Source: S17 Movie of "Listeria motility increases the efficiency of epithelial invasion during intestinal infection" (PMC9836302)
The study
The authors use two-photon imaging of mouse and human intestine, together with computer simulations, to study how the motility of Listeria affects its encounters with the gut epithelium and with host phagocytes.

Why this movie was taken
It looks at neutrophils and bacteria together on the luminal surface of the epithelium. LysM-GFP mice (neutrophils green) were infected in the gut lumen with 1x10^8 Listeria. At 5 h the ileum was explanted, rechallenged with 1x10^8 Listeria grown at room temperature and labelled with BacLight-Red (red), and imaged. Two recordings are shown: top row, slow imaging (labelled f=25s; the caption says 24 s), clock in min:sec, 0:00 to 22:30; bottom row, fast imaging (f=100ms), with its own clock, 0:00 to 0:18, which the caption gives as seconds:msec. The rows therefore do not share a time scale. Left, whole field; right, enlargement of the yellow box. Coloured lines are cell tracks, with colour encoding time; small pale spheres or dots are software overlays. Scale bars 50 µm.

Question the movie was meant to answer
How do neutrophils and bacteria each move on the epithelial surface, and how do they come into contact?

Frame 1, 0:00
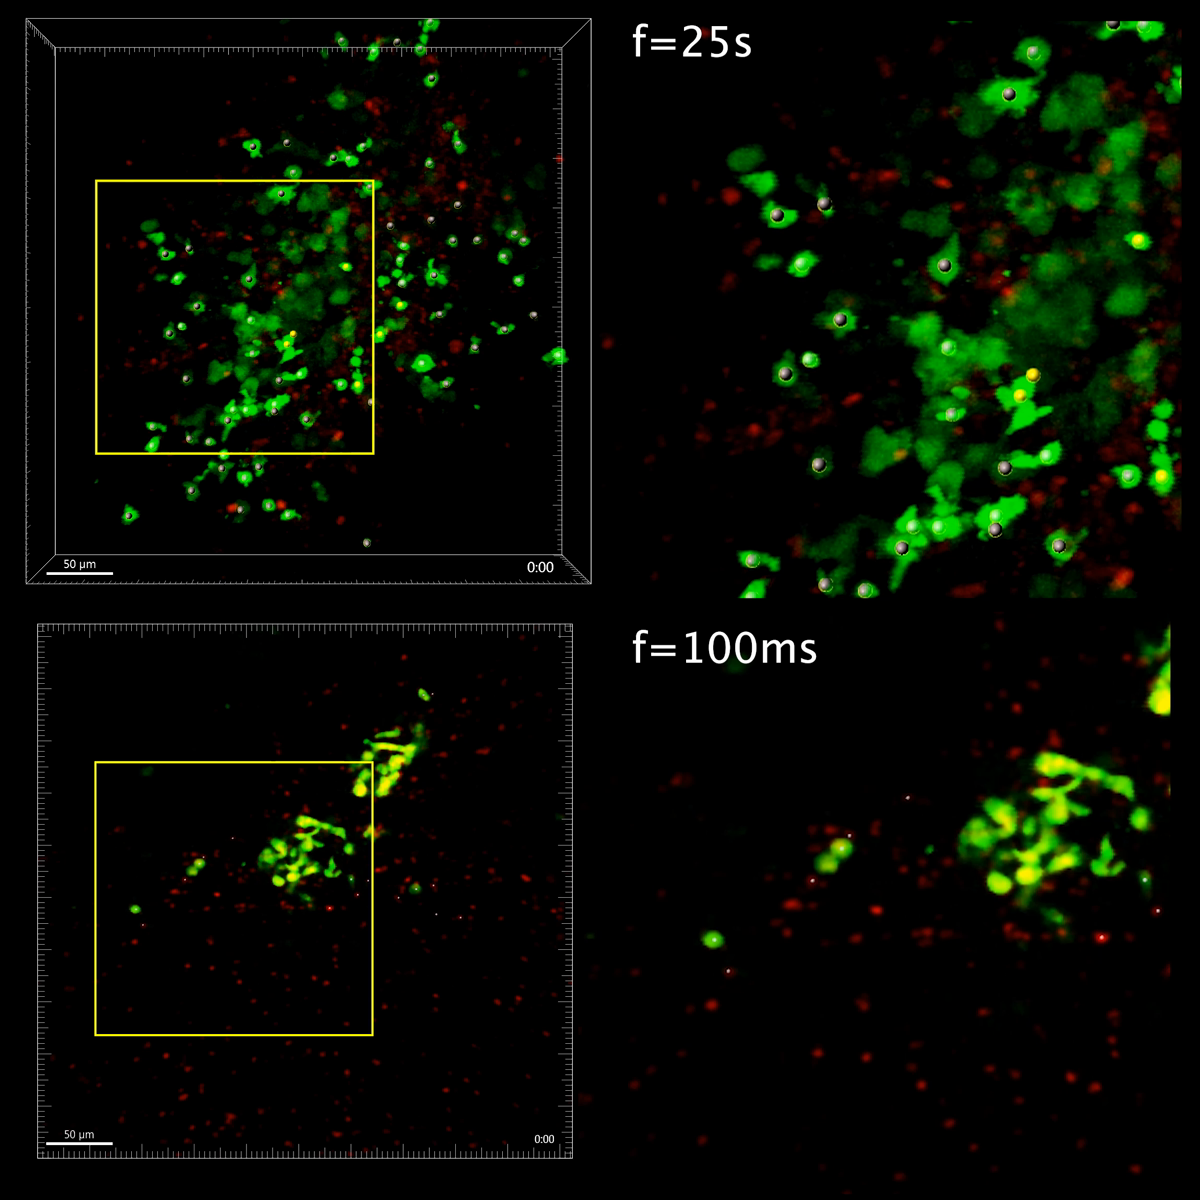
The system is the inflamed luminal surface of the mouse ileum, where neutrophils share space with Listeria. In gut infections generally, neutrophils leave blood vessels, crawl through the lamina propria and cross the epithelium into the lumen, where they can engulf bacteria. Listeria grown at room temperature make flagella and can swim, whereas many strains shut flagella down near 37 °C. Only the rechallenge bacteria carry BacLight-Red, so those from the first dose are unseen. The two frame rates fit two speeds: neutrophils crawl micrometres per minute, while swimming bacteria cover micrometres per second.

Recruitment is already well advanced at this 5 h stage. In the slow recording, dozens of LysM-GFP cells lie scattered or crowded together, many of them elongated or irregular with protrusions, as expected of crawling neutrophils. Dimmer, broader cells are probably deeper neutrophils or LysM-positive monocytes or macrophages. Bacteria lie between them, some in dense patches. In the fast recording, neutrophils form two tight clusters with a few outliers, while bacteria are mostly dispersed as single points. Red signal overlaps the clustered neutrophils, which could mean attached or ingested bacteria, but also bleed-through or autofluorescence. Contact, uptake and motion cannot be judged from this one frame.

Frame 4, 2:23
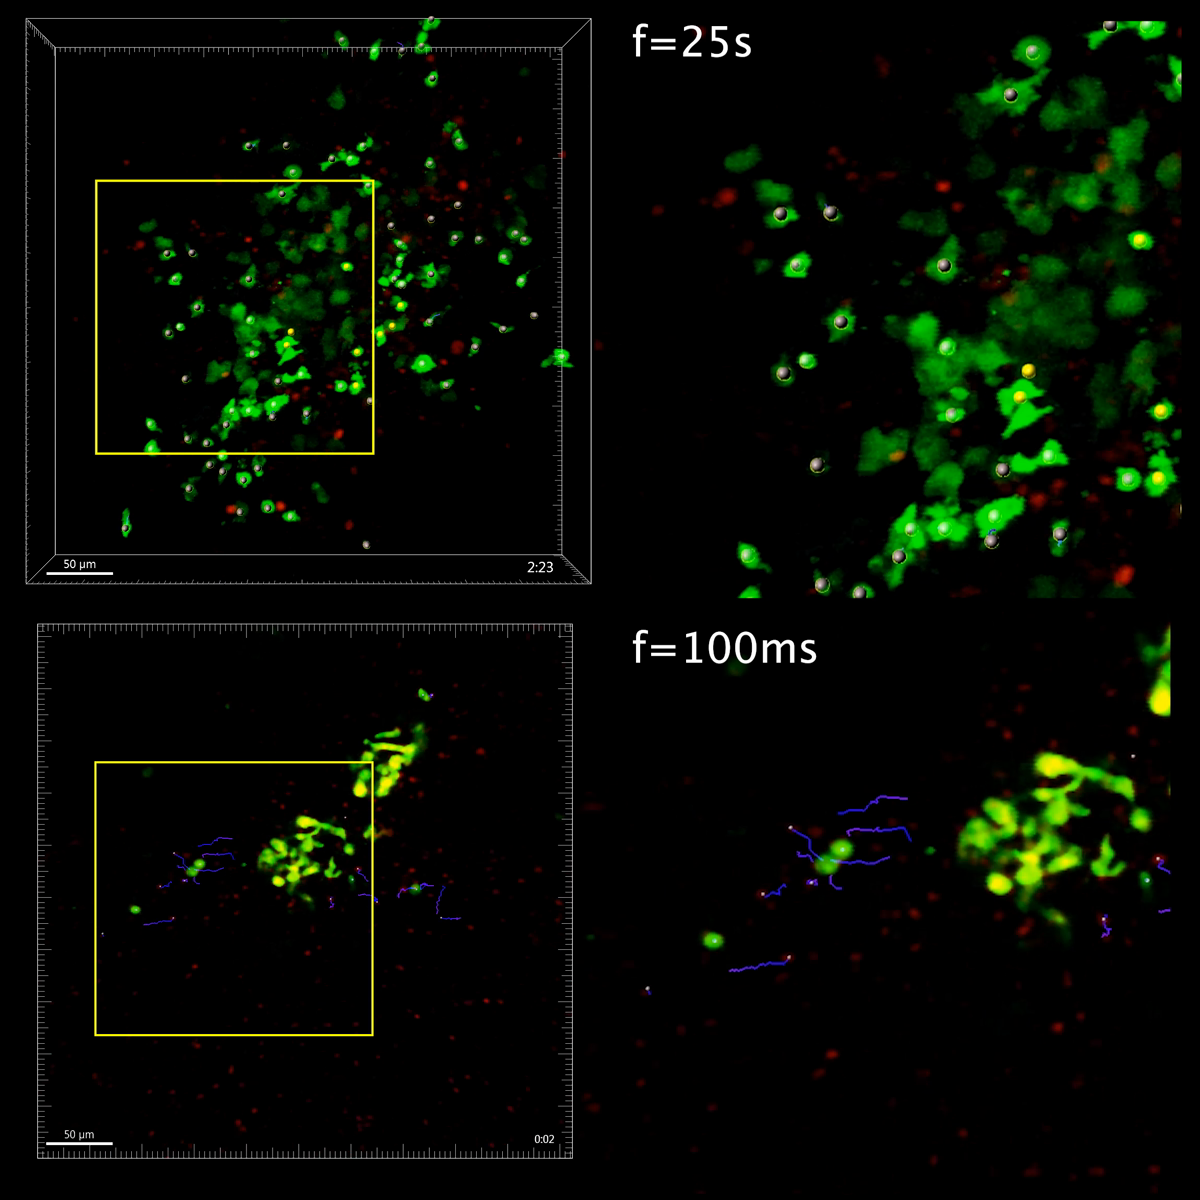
The bacteria and neutrophils are now clearly working on different time scales. In the fast recording, tracked Listeria cover roughly 20-30 µm within about 2 s, around 10 µm/s, which fits flagellar swimming. Neighbours travel in opposite directions and some paths bend, which argues against simple drift or flow. Another tracked bacterium beside the neutrophil pair stays almost in place, so it may be attached or non-motile. Two bacteria approach the pair from opposite sides and their paths stop at its edge, while another path begins there and leads away. Swimming therefore brings Listeria right up to neutrophils within a second or two; whether the first two stopped, went out of depth or were lost against the bright cells cannot be told.

Over 2 min 23 s, most tracked neutrophils move less than about 2 µm while protrusions change shape, so their irregular outlines reflect mainly local probing. At least two crawl already: one outside the enlarged region drags a tail behind it and covers about 9 µm, near 4 µm/min. Red signal around the cells falls by half in the first 48 s and more slowly afterwards, probably because bacteria leave the imaged volume, with some bleaching; uptake is not shown. One red-containing spot stays inside a broad LysM-GFP cell, consistent with earlier ingestion or autofluorescence.

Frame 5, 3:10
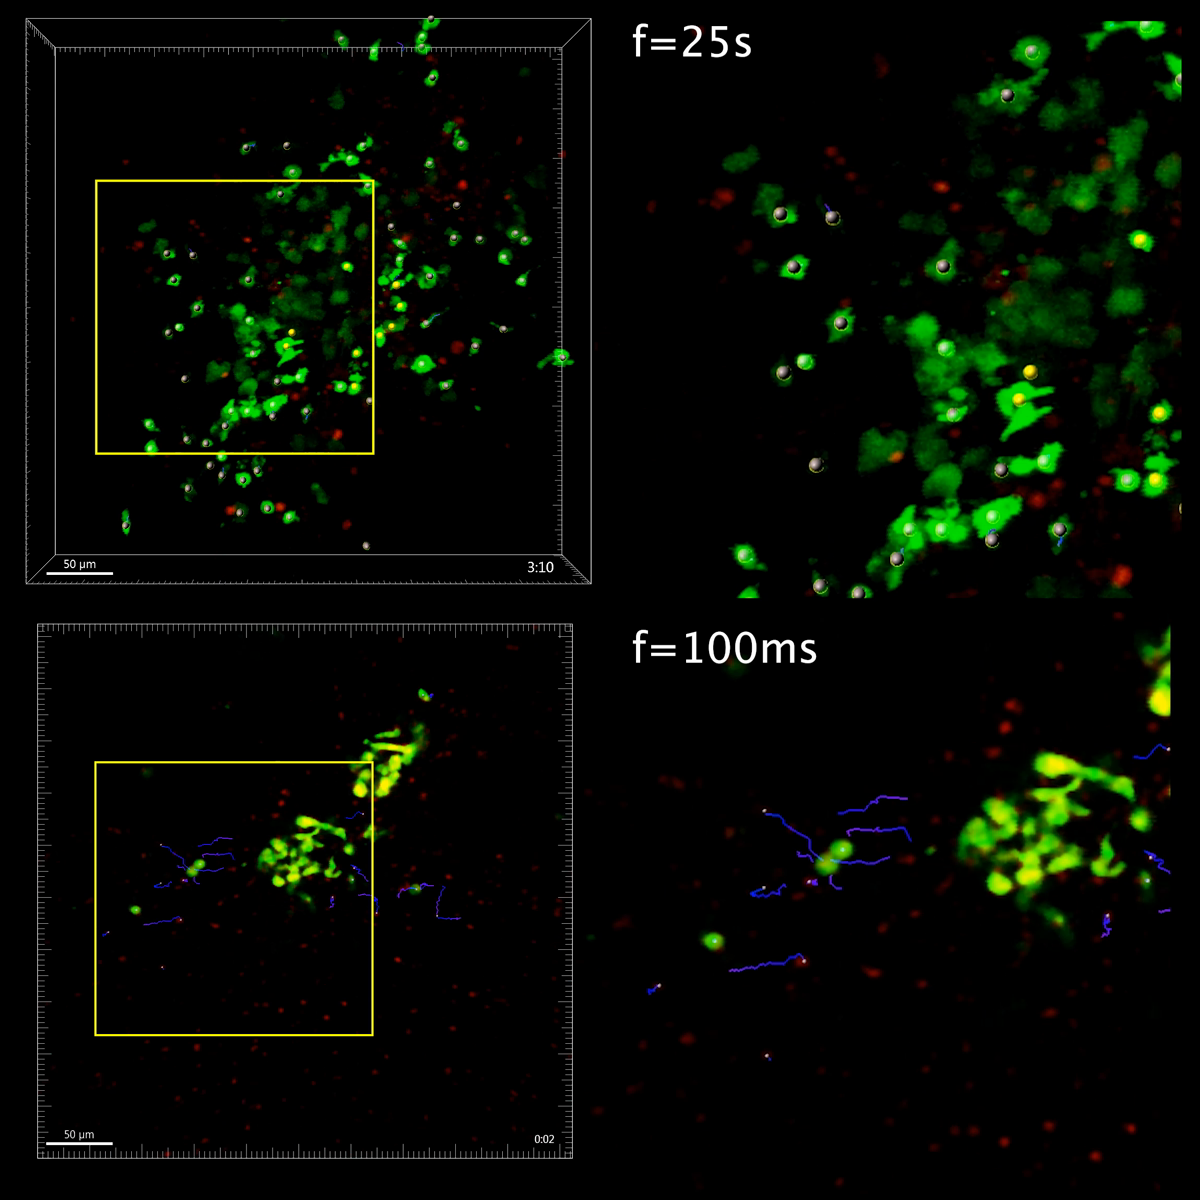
Single Listeria are still searching the surface by swimming, while most neutrophils barely relocate. In the fast recording, under a second passes. The bacterium whose path begins at the edge of the neutrophil pair moves about 10 µm farther away. It leaves freely, so being next to a neutrophil did not hold it, although it may have been above or below the cells. A neighbour makes a sharp turn and partly retraces its path, another sign of active swimming. The bacterium beside the pair again stays put. Others advance only a few micrometres, so motility is mixed, perhaps because of mucus, surface contact or lost flagella.

Over 47 s in the slow recording, most tracked neutrophils shift by no more than 1-2 µm, and a forked cell keeps its two protrusions with slight reshaping. They are probably adherent and probing locally. At these speeds, encounters would depend mainly on bacteria swimming into neutrophils. The crawler outside the enlarged region advances another 3 µm as its tail thins. The red spot remains in the broad LysM-GFP cell; no new uptake is evident.

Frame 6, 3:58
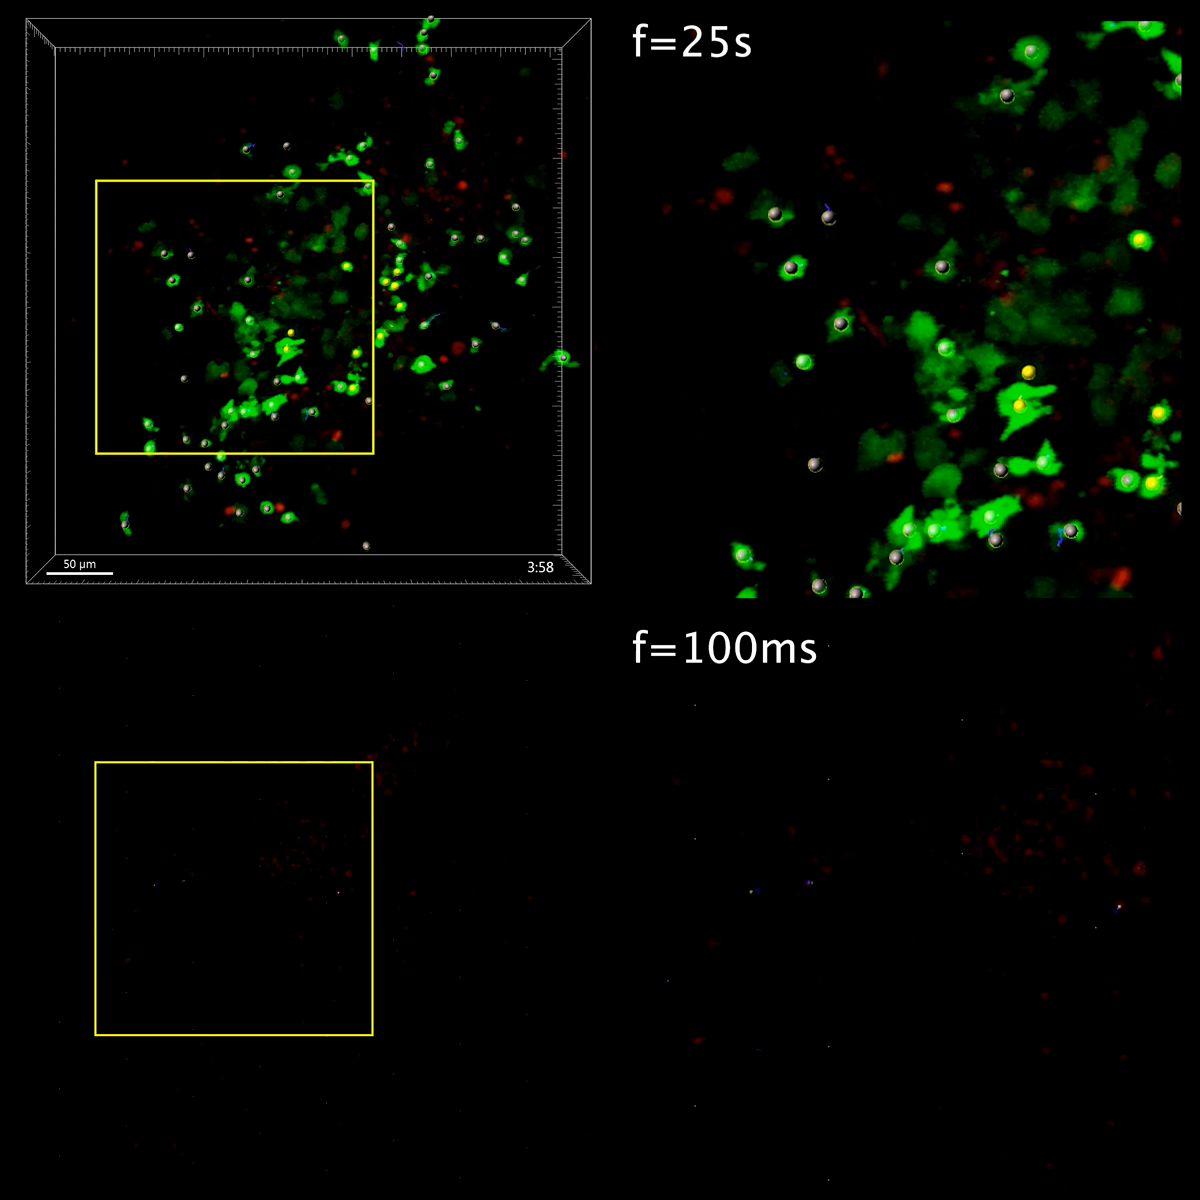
A minority of neutrophils are crawling while most stay anchored and probe. Over these 48 s in the slow recording, one tracked LysM-GFP cell beside the crowded group moves about 4 µm, roughly 5 µm/min, and its track turns sharply. Another outside the enlarged region, stretched between two arms, shifts about 6 µm along one of them. Their neighbours mostly shift 1-2 µm or less, so tissue drift alone would not explain these steps.

The stationary cells are still remodelling their edges. The forked cell becomes more star-shaped, and an isolated cell thickens and lengthens the short protrusion it has carried since the start, probably by actin assembly. An elongated BacLight-Red signal appears near one neutrophil; it could be a bacterium or bacteria arriving, but contact is unproven. The red spot persists inside the broad cell.

The fast recording blanks out as a whole, frame included, so this is a display break, not loss of cells or bacteria.

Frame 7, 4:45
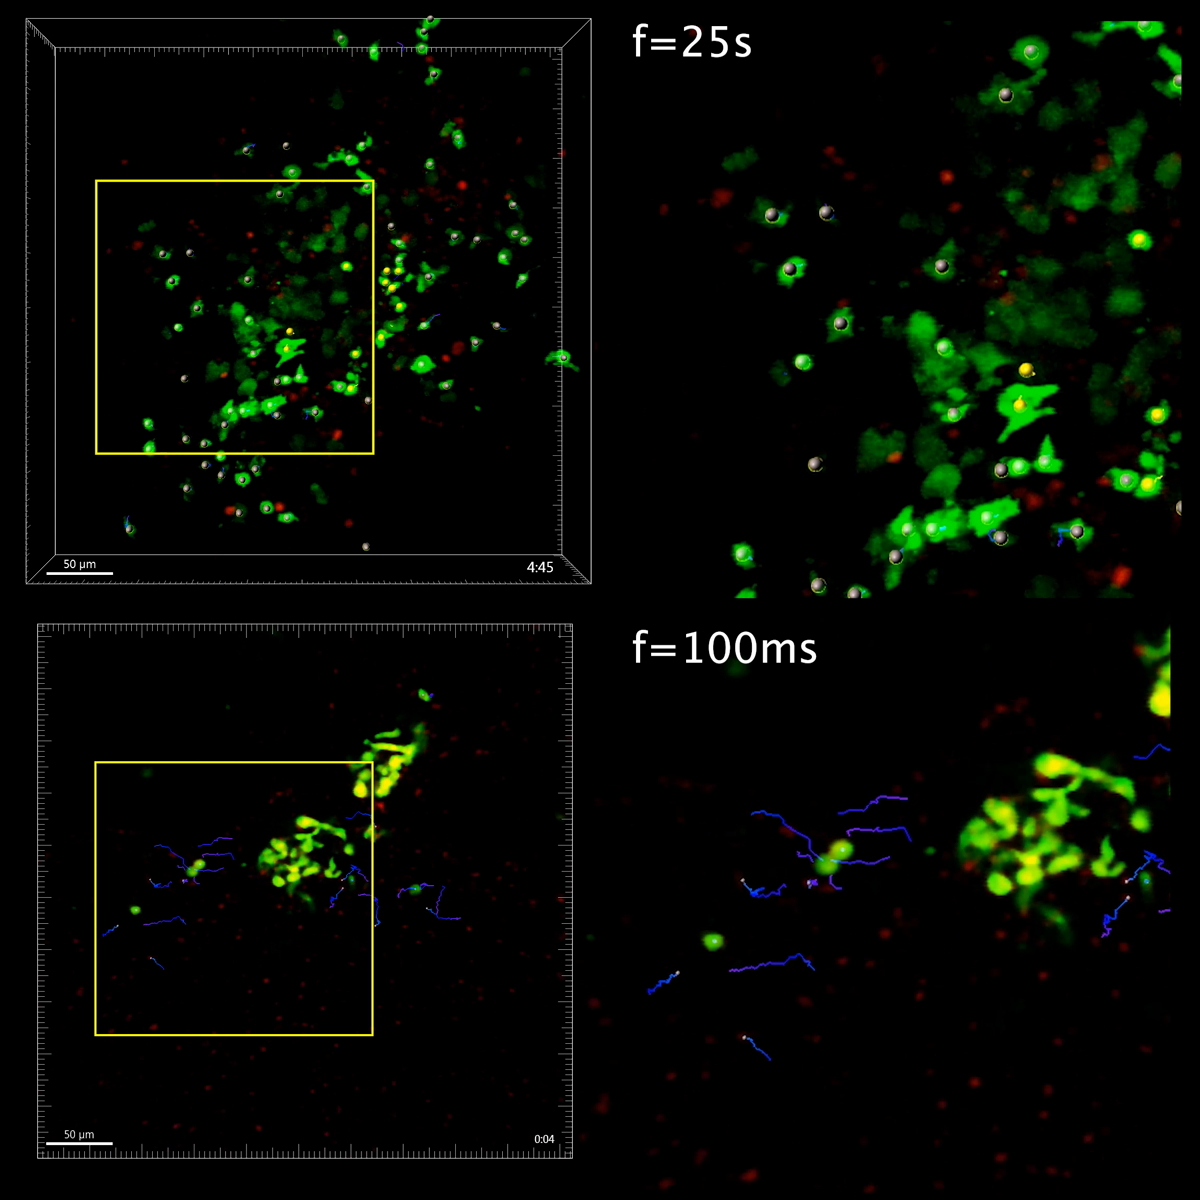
Swimming Listeria sweep past neutrophils that hardly move on this time scale, so bacterial motility seems to set the encounter rate. The fast recording returns at 0:04 with its neutrophil clusters intact. New bacterial paths there bend and double back over roughly 10-20 µm, including two beside the larger cluster, but none shows an arrest on a neutrophil. The bacterium beside the pair remains in place, strengthening the case that it is attached or non-motile.

Over 47 s in the slow recording, the crawler beside the crowded group keeps its new heading and advances 2-3 µm, while another near the field edge covers 4-5 µm. Most others stay put but remodel. The star-shaped cell redistributes its protrusions, and the isolated cell pulls in the protrusion it has kept since the start, probably through actin turnover and contraction. This is probing without commitment to a direction. The elongated BacLight-Red signal beside one neutrophil is gone without red appearing inside the cell, so it probably marked a brief passage rather than capture.

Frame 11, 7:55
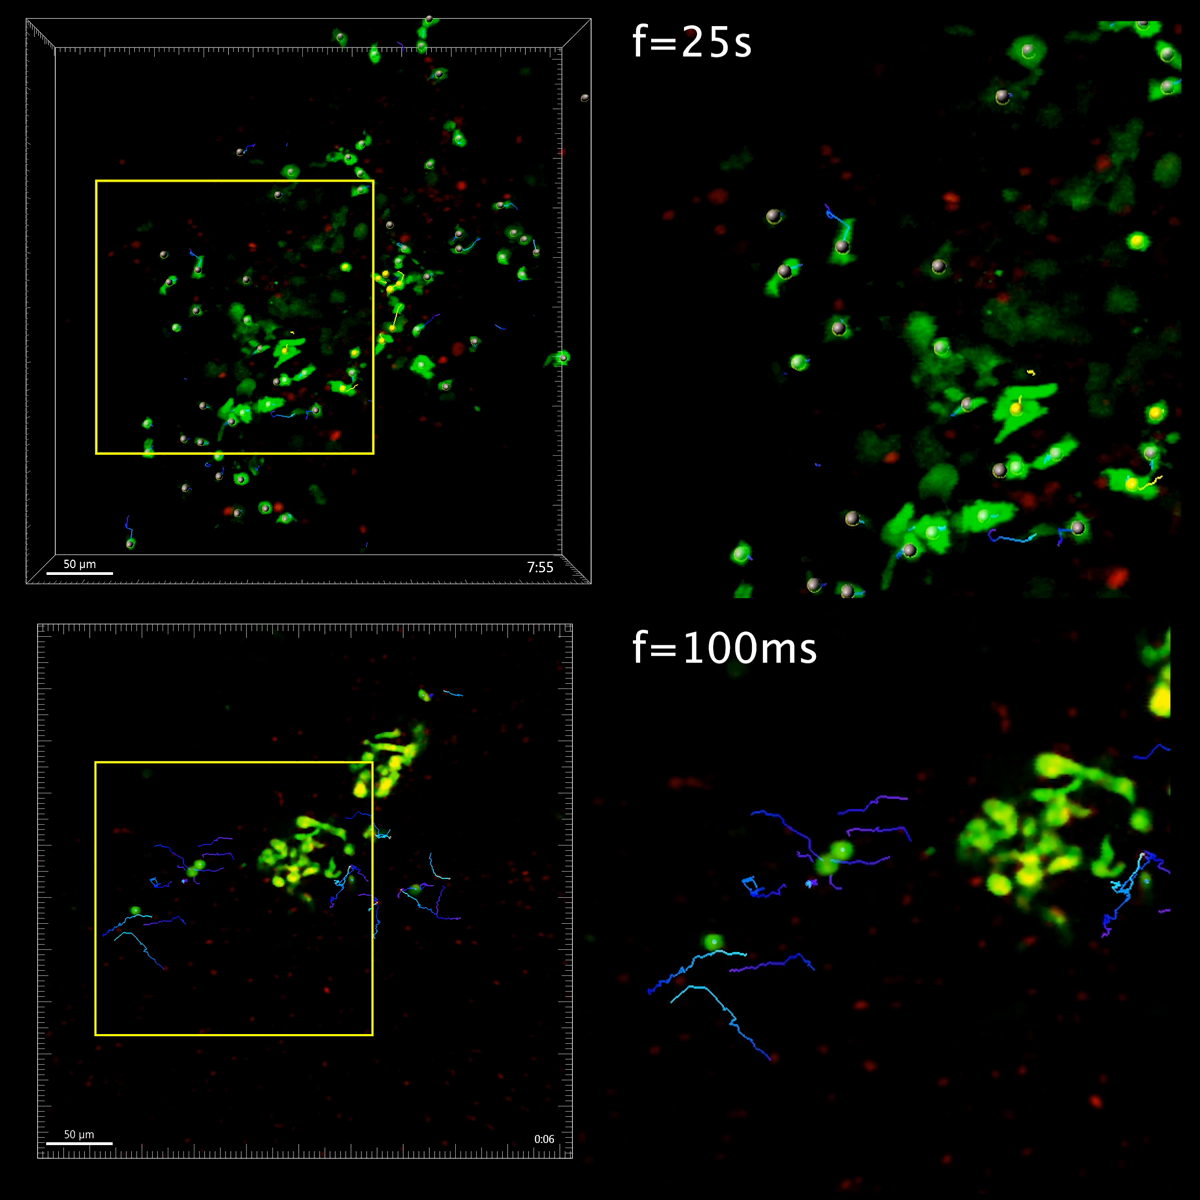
Crawling now recruits another neutrophil: a dim, tracked LysM-GFP cell left of the crowded group covers about 14 µm in 3 min 10 s and turns into a brighter, elongated cell, probably rising into the imaged volume. Below the crowd, a second, dim tracked cell runs about 10 µm toward the earlier crawler, which has stopped; its track then ends, perhaps because it left that volume. So neutrophils switch between crawling and anchored probing rather than forming two fixed groups. The star-shaped cell fills in its gaps to become a broad sheet of nearly 300 µm², many times the area of a rounded neutrophil, so it is probably two or more overlapping cells. Others elongate and one extends a thin process from the crowd, probably by actin remodelling.

In the fast recording, about 2 s suffices for a bacterium to skim past the isolated neutrophil and continue; another swims roughly 35 µm on a curved path. Beside the large cluster, paths fold back repeatedly, which lengthens exposure to neutrophils, yet no capture is evident. The bacterium beside the pair is last marked at about 0:05. It stayed within a few micrometres for some 5 s, but whether it then detached, sank out of depth or was taken up is not shown.

